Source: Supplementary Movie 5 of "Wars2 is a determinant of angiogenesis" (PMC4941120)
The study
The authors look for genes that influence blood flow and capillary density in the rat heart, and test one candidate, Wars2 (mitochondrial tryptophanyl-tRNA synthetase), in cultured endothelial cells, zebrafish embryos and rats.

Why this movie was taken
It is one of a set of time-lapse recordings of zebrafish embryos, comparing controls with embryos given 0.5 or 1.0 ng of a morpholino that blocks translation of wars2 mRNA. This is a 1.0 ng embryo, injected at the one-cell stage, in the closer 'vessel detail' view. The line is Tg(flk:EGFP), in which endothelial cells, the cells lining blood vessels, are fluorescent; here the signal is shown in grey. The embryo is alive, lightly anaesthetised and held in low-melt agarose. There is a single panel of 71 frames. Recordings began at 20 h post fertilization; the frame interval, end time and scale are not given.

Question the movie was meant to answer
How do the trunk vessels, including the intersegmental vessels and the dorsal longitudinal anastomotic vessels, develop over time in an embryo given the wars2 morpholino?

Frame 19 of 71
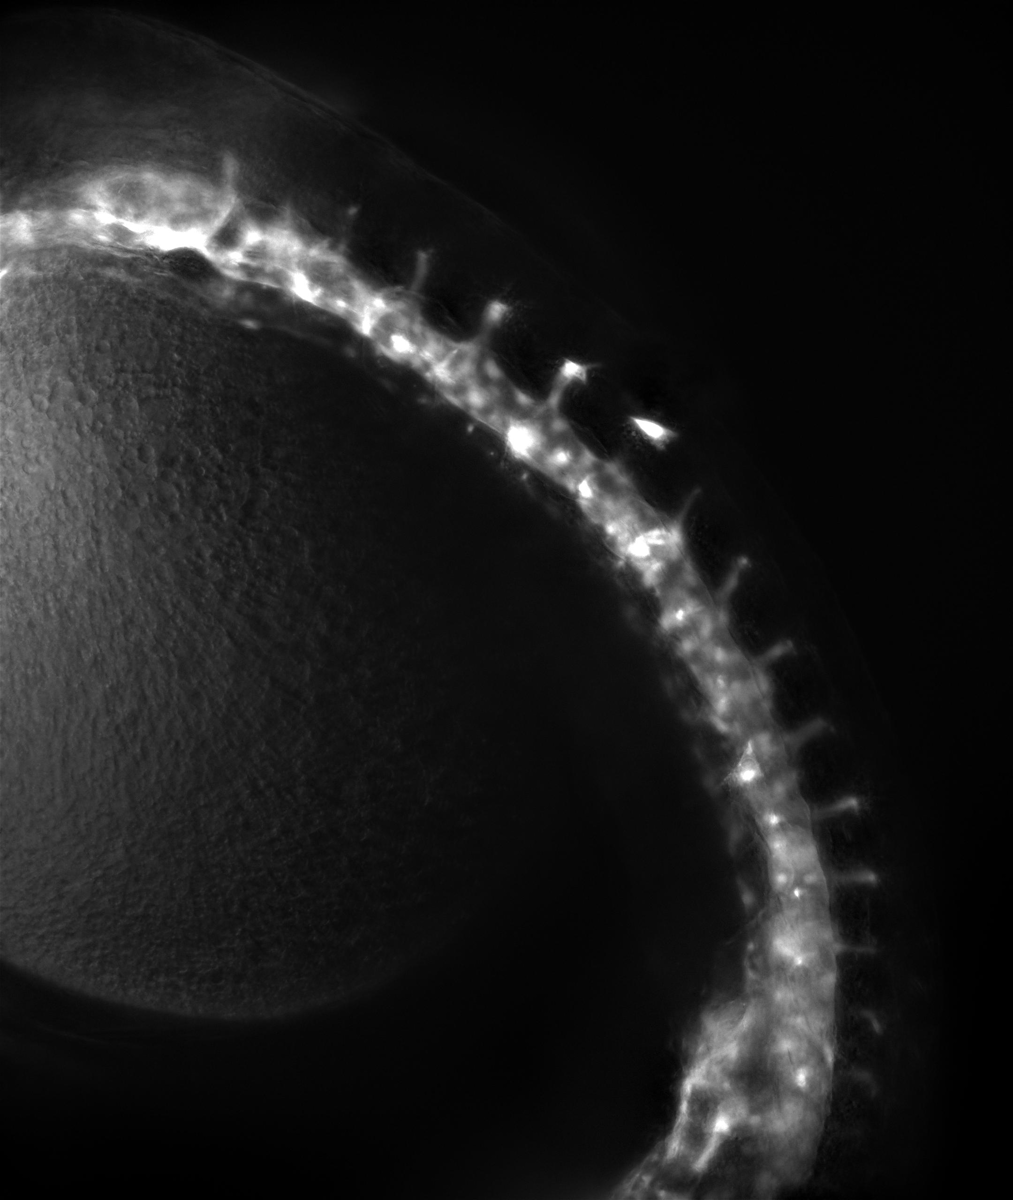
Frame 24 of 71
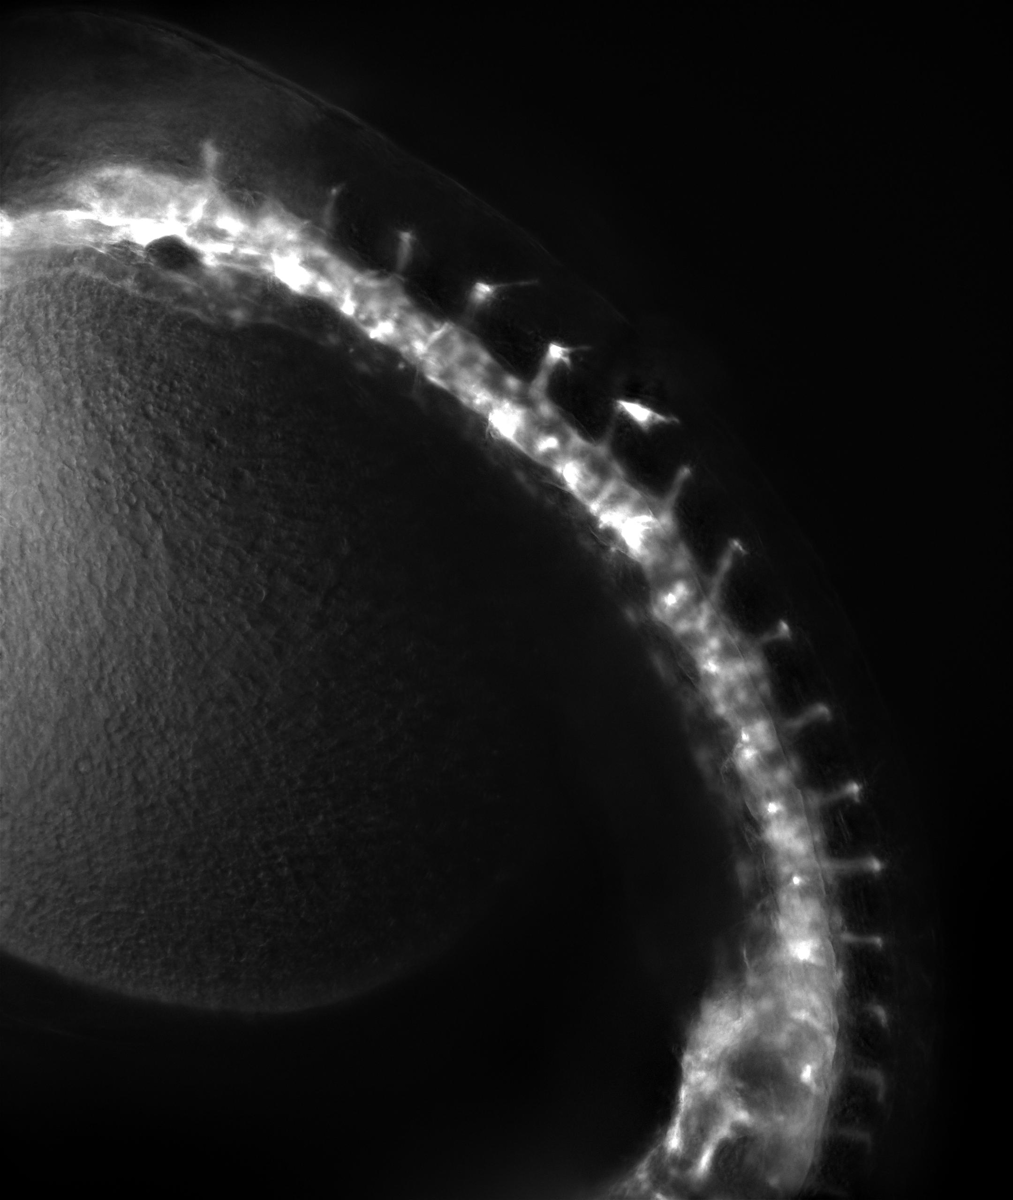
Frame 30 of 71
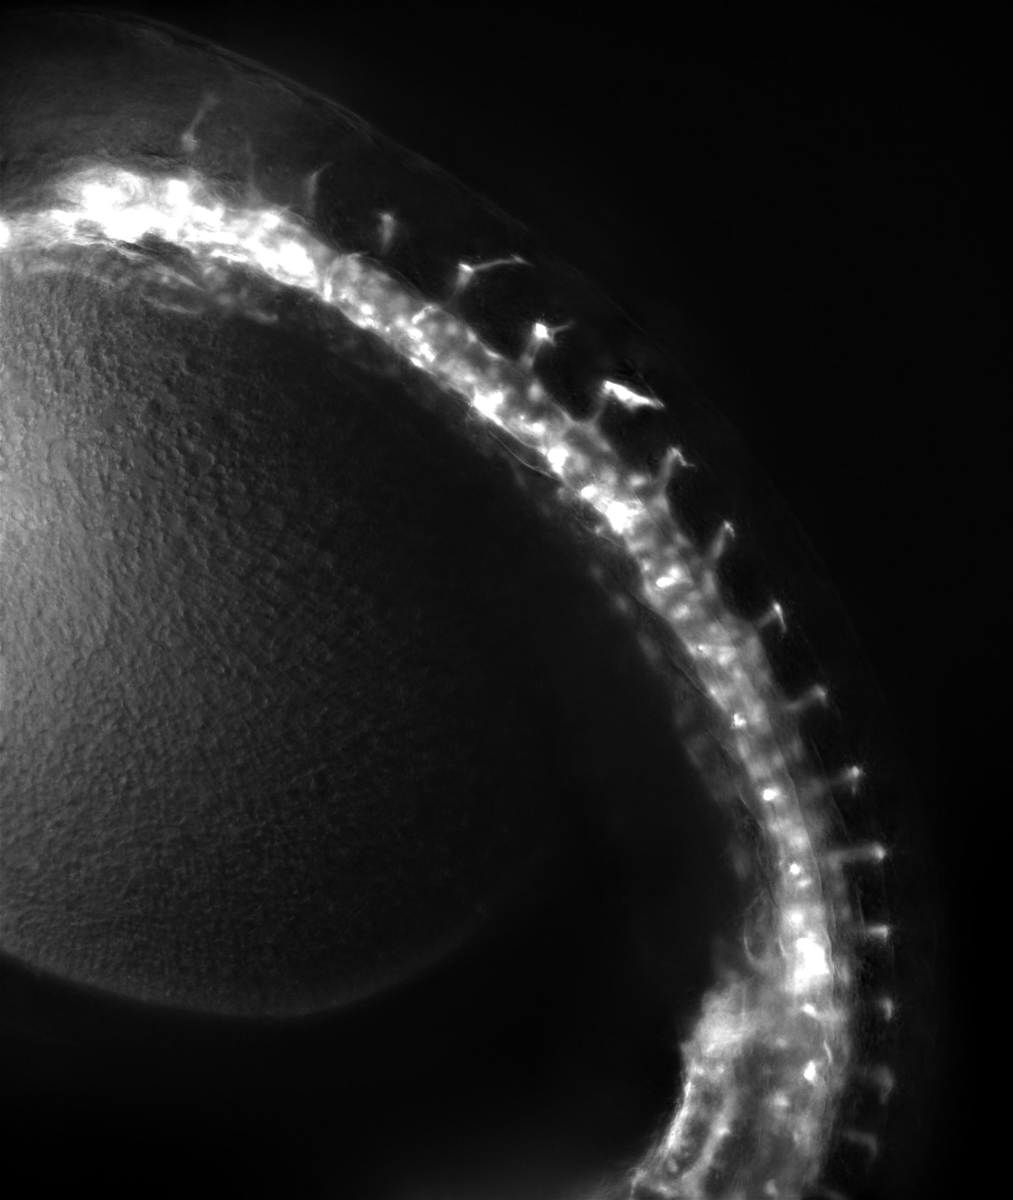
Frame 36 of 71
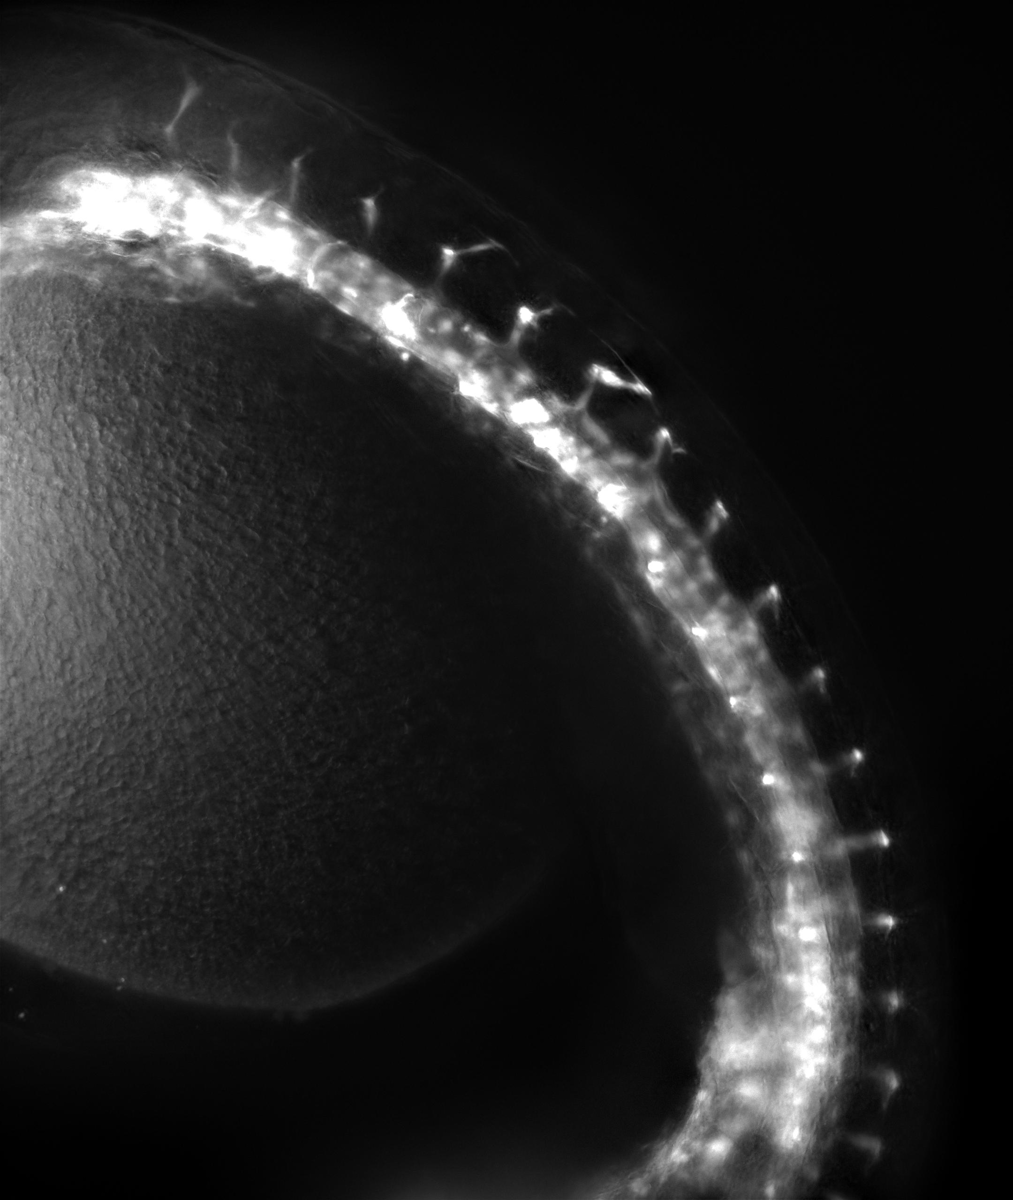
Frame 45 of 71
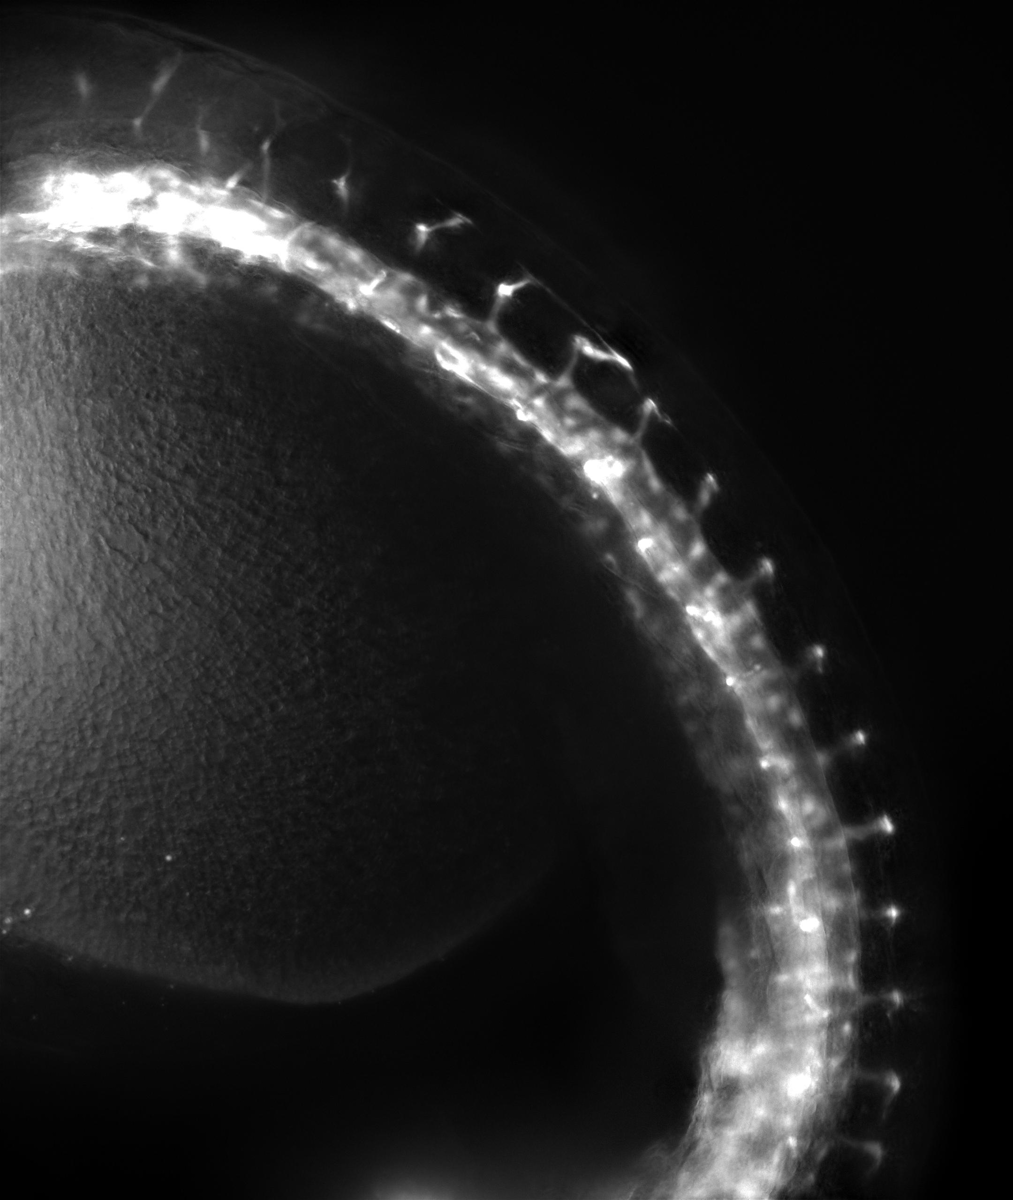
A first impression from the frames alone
Tip cells may lose their visible stalk and be left stranded above the aorta. Around frames 17-21 the headward neighbour of the old leader is a process rooted on the cord. From about frames 27-30 its bright part becomes a compact, then triangular, cell body with a dark gap beneath it, and it stays there to the end with little or no stalk visible. The old leader also shows a bright body and lateral process with little visible base from about frame 39. The notes say stalks were kept, so this is a different failure from stalled climbing. Inference: a tip cell that moves up without a stalk cell dividing or following behind it would stretch its link thin and might break it. That would fit a growth or proliferation defect better than a guidance defect. Defocus on the curved anterior trunk is the main alternative.

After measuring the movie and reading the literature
Climbing vessel sprouts lose their visible foothold
In one zebrafish embryo with reduced wars2, two of four neighbouring vessel sprouts examined start out visibly joined to the main trunk vessel and later show no measurable link to it, but a flat fluorescence view cannot tell whether they broke off or only thinned or tilted out of sight.

What cannot be tested comes first. The movie has no depth, membrane or nuclear information, so neither a physical break nor its cause can be shown, and the stalk measurement was not run on controls.

In the zebrafish trunk each intersegmental vessel begins as a sprout from the aorta. A tip cell climbs while cells behind it keep the root. The reader proposed that here some tip cells climb and lose that root.

The visible part holds for two of four anterior sprouts examined, in one embryo. The headward sprout (S1) is a rooted column at frames 17-21, with a stalk at least 41 grey levels above its flanks. In stacks aligned on the moving body this falls to 8 by frames 28-33 and about 2 by frames 42-50. The sprout with the lateral process (S2) holds about 26 until frame 33 and then drops to 3, while the tailward neighbour S3 keeps a measurable stalk. A frame-by-frame path measure agrees, but it also gave false gaps on S3's visible stalk in some frames, so I rely on the stacks. The cell bodies sharpen as the stalks vanish. This argues against whole-sprout defocus, not against a base out of plane.

The other two sprouts count against a break. S4, and S3 at frame 1, start as bright bodies with an apparent gap and later show a stalk. S1's tail also tapers almost to the cord at frames 58-71. I therefore favour thinning below detection or out of plane (about 0.60) over true separation of at least one cell (about 0.35). Missing stalk-cell division as the cause fits the paper's cell-cycle data but is untested.

The supposed 0.5 ng detail movie is this same embryo, rotated, enlarged and background-clipped. The 0.5 ng 'whole' movie likewise looks like a crop of the 1.0 ng whole movie. Movies 4 and 5 appear to have swapped labels, so this is probably a 0.5 ng embryo. The injected trunk series thus holds two embryos. In the second, one sprout ends as a faint spot with little stalk, but its neighbours dim too. Controls keep their stalks and complete their vessels by eye.

The passages read in the paper report delayed or absent elongation and missing dorsal connections, not root loss. Its two-photon panels in Fig. 3g show apparently isolated bodies in injected embryos, a hint only. The nearest known case is the unconnected single endothelial cell of aquaporin double mutants (PMC11841990). What remains new is a watched loss of visible footing in two sprouts.

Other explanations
1. Base lies out of the focal plane as the curved anterior trunk drifts, about 0.30 (part of the 0.60 above). For: widefield-type time-lapse (Nikon Ti-E, camera), bodies drift over 100 px, faint S1 tail late, gaps that close in S3 and S4. Against: bodies get sharper, S3 stalk remains. Body sharpness does not test focus at the base: not excluded.
2. Thin intact thread below detection, about 0.30. For: gradual taper, residual contrast. Against: no continuous ridge above sham in S2.
3. Dimming or bleaching, below 0.1 as sole cause. Whole-image mean falls only after about frame 41 (37.8 to 29.6 at f71), while S1's stalk is lost as the mean still rises. Stronger for the s9 sprout, where neighbours dim too.
4. Saturation or display scaling, below 0.05. Saturated pixels stay under 1% in sampled frames; the gap pixels are near background.
5. Normal vein remodelling (some wild-type intersegmental vessels later give up the aortic root for a venous one; established knowledge), about 0.05. No venous sprout seen reaching either segment.
6. Death or fading of the cell, about 0.05 for S1 and S2: bodies stay visible, extend processes and do not fragment.

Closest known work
PMC11841990 (opened, passages), nearest: aqp1a.1/aqp8a.1 double mutants have a Class II defect (14.3% of truncated ISVs), absence of the ISV in which sometimes a single endothelial cell is present that is connected to neither aorta nor DLAV; Class III includes an arterial ISV that is not connected. Same: stranded segmental endothelial cell. Differs: other genes, confocal stacks at 3 dpf, an endpoint in the passages read. What is left as new: only the watched loss of a visible root in 2 of 4 sprouts of 1 wars2 embryo, with separation unproven.
PMC3471071 (opened, passages): Hlx1 sets stalk-cell potential; says stalk cells maintain connectivity with the parental vessel. Supports the idea behind the reader's inference; no stranded cell in the passages returned.
PMC4941120 (source, opened): delayed or absent ISV elongation, not root loss.
Seen in search results only: PMC4610218 (division in sprouts), PMC4325377 (UXT, shorter ISVs, impaired division), PMC7567607 (Apelin), PMC2808391 (VE-cadherin knockdown, apparently normal peripheral vessels), PMC5929932 (hars, hyperbranching).
From memory, a lead only: VE-cadherin mutants in which tip and stalk cells separate; my search did not return that paper.

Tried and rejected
A check (feature matching) failed: module missing. A check (plain template correlation) gave impossible values above 1 and was discarded; replaced by the high-pass version in checks. A check stopped before s6-type templates from s7 were compared with the control and before the control template was run, so the s7/s9 identity rests on its partial result plus appearance. A check: the S4 trace and several S3 values are invalid because the cord-edge fit moved, including false gaps on a visible S3 stalk; failed sham fits are coded -99. A check crashed; repeated in a check. Counting s6 as an independent 0.5 ng repeat was rejected. The stalk measure was not run on controls, s7/s9 or posterior sprouts, and can no longer be run.

